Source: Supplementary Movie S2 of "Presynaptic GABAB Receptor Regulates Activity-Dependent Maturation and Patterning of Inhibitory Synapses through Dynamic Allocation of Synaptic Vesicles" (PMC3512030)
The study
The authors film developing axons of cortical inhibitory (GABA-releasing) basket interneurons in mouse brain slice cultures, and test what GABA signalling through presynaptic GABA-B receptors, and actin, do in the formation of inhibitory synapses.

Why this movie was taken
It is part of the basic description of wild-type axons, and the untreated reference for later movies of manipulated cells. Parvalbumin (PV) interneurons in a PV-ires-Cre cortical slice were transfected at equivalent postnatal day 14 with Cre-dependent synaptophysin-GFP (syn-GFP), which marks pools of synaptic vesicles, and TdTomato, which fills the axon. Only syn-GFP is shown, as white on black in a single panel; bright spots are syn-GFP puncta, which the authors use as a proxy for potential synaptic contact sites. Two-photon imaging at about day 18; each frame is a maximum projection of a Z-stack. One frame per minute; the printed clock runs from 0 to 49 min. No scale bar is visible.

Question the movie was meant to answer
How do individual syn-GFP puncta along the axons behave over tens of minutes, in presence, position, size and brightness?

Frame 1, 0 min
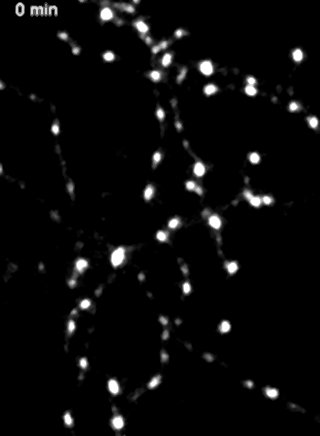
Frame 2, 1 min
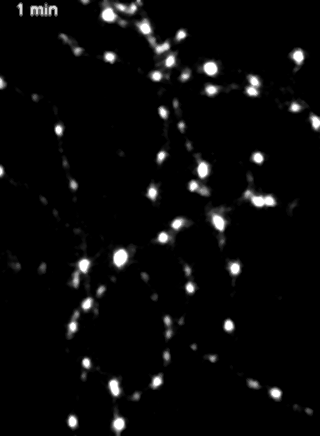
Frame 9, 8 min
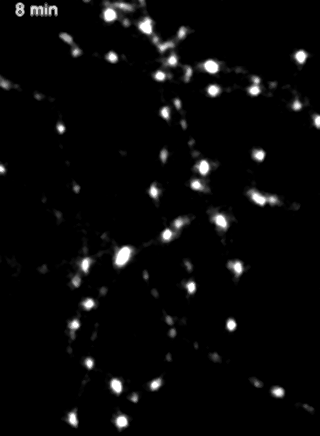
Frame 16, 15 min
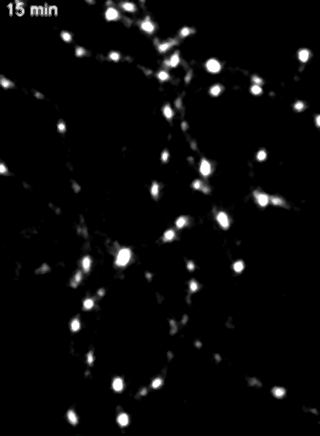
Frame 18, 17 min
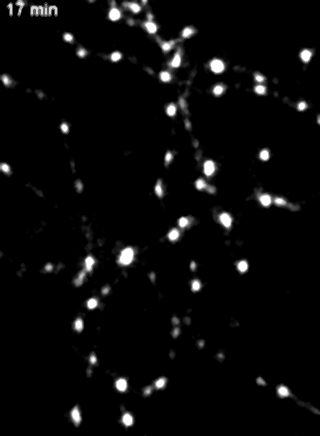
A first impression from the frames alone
One initially bright bouton declines gradually to a dim, spread remnant while neighbours on both sides stay bright. Seen: the punctum is compact and bright through about 12 min, weaker by 14-19 min, a smear near 25 min, and small and dim after that. It does not regain its early brightness when the field brightens at 44 min, while neighbours above and below on the loop do brighten. The notes do not follow it, and it would count as 'still visible' in the survival tally. Inference: a slow, in-place loss over about 15-25 min may be better evidence of real vesicle dispersal than the abrupt lower-right drop, because it shows no obvious opposite-phase flicker. Persistence in position would then hide near-emptying of a site. A slow local depth change remains possible.

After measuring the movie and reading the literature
One bouton slowly loses half its vesicle signal
Over about 15 minutes one swelling on a young inhibitory axon dims to roughly half its early brightness and stays dim while the swellings next to it keep theirs, a kind of slow, one-site change that this paper and others already show.

One bouton on the left of the lower axon loop loses signal and its neighbours do not. The count is one of 18 wild-type puncta of like starting brightness. The tests that would settle the cause, raw stacks and TdTomato, cannot be run here.

Its integrated syn-GFP is steady for about 13 min, falls with a midpoint near 16 min and is low from about 25 min. The field also dims at frames 22-44 and jumps back at 45, so the raw trace overstates the loss. The first ten and last six frames have matched field brightness; across them the bouton keeps 0.56 while the five nearest bright boutons keep 1.01-1.14. Clipping of the early spot makes 0.56 an upper bound, and harsher clipping leaves it the lowest of its class.

Details of the first reading fail. The remnant is not spread except near frame 26. It does brighten with the field at frame 45, only not to its old level. Near-emptying is not shown.

The likeliest meaning is partial shrinking of one vesicle pool. The site stays put, its dim spot is no wider than peers of like peak, and the shaft toward the lower neighbour does not dim. Against this, the shaft toward the upper neighbour falls by about half, and two dim puncta across the loop also fall; a local depth shift stays open at about one in five. Dispersal along the axon is untested: no rise was found around the bouton, and the shaft is near the display floor.

Similar gradual losses appear in the cofilin-S3A field (4 of 23) and the KO+S3D field (1 of 23), none in the KO field (0 of 10), and the one tracker hit in the S3D field is false. No gradual loss among ten KO puncta does not match a simple link to GABA-B loss; with one field each no rate is claimed.

The source does not discuss this bouton and its tally would likely call it stable, yet Fig 1F marks boutons that 'shrink and diminish their syn-GFP signal'. PMC3693093 reports large, neighbour-independent volume changes of persistent inhibitory boutons over tens of minutes to hours; PMC4049477 reports gradual synaptophysin-GFP loss; vesicle exchange at about 4% of the pool per minute is fast enough. What is left is a 1-min trace of a known behaviour and a fair caution about counting boutons by presence alone.

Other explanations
LOCAL DEPTH CHANGE: for, max projection only; upB-side shaft dims; the dim punctum at (164,356) across the loop ends at 0.32 and (164,320) at 0.64; against, no widening, neighbours steady, dn1-side shaft not dimmed, and (165,335) between those two is 0.80. A punctum cut by the stack edge need not look wide, so the width test is not decisive. About 0.20.
WHOLE BOUTON SHRINKS with its vesicles: cannot be separated without TdTomato; Fig 1F-G favour it. A variant of the best reading.
SLOW FLUCTUATION that would later return: not excluded; the target never vanished and did not return in the ~30 min left. Also a variant: a loss, but not permanent.
GAIN, FIELD FOCUS OR BLEACHING: explain the dimming at 22-44 and the jump at 45, not the loss between matched ends. About 0.03.
TRACKING OR NEIGHBOUR OVERLAP: about 0.02; seen by eye in all 50 frames.
EXCHANGE WITH A NEIGHBOUR: slow correlation with dn1 -0.63 and br -0.54, upA 0.00, upB 0.17. The negative values can arise from saturation of those spots, so this is neither shown nor excluded.
The remaining 0.07 is unassigned.

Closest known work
Nearest outside the source: PMC3693093 (opened in passages). GAD65-GFP inhibitory axons, hippocampal slices: persistent boutons show large volume fluctuations, uncorrelated between neighbours, over tens of minutes to hours. Same conclusion; differs in region, cytosolic marker and slower sampling.
PMC3512030 (source, opened): Fig 1F, same marker, cells and behaviour; 30-min sampling, no brightness trace.
PMC4049477 (opened in passages): gradual and sudden synaptophysin-GFP loss at developing cortical contacts, focus-locked; dissociated culture, contacts on HEK cells, hours.
PMC2908741 (opened in passages): vesicle exchange about 4% of the pool per min and continuous fluctuation; hippocampal; BDNF lowers boutons while flanks rise, a flank rise not found here.
PMC3409177 (opened in passages): SV2A content at cortical synapses changes over 8-12 h.
PMC7578807 (abstract opening only): actin-driven vesicle traffic.
Left as new: only a 1-min brightness trace of one such loss in a PV axon.

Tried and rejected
Field gain or focus as the whole cause. Lasting spread. Spill into rings or shaft: no rise found, but signal near the floor. Exchange with a neighbour from slow anticorrelation: unsafe because of clipping. Spatial trend: a fitted plane predicts 0.90 at the target but scatter is 0.72 in log, so it is uninformative. Defocus by width: not wider than peers, not decisive. Repeat in S4: false, leaves the frame. Frame-difference check for repeated frames wrapped in 8-bit; not used. The method does report the lower-right loss at (226,325) (0.01), but it misses that spot's faint later signal, so that number is too low.

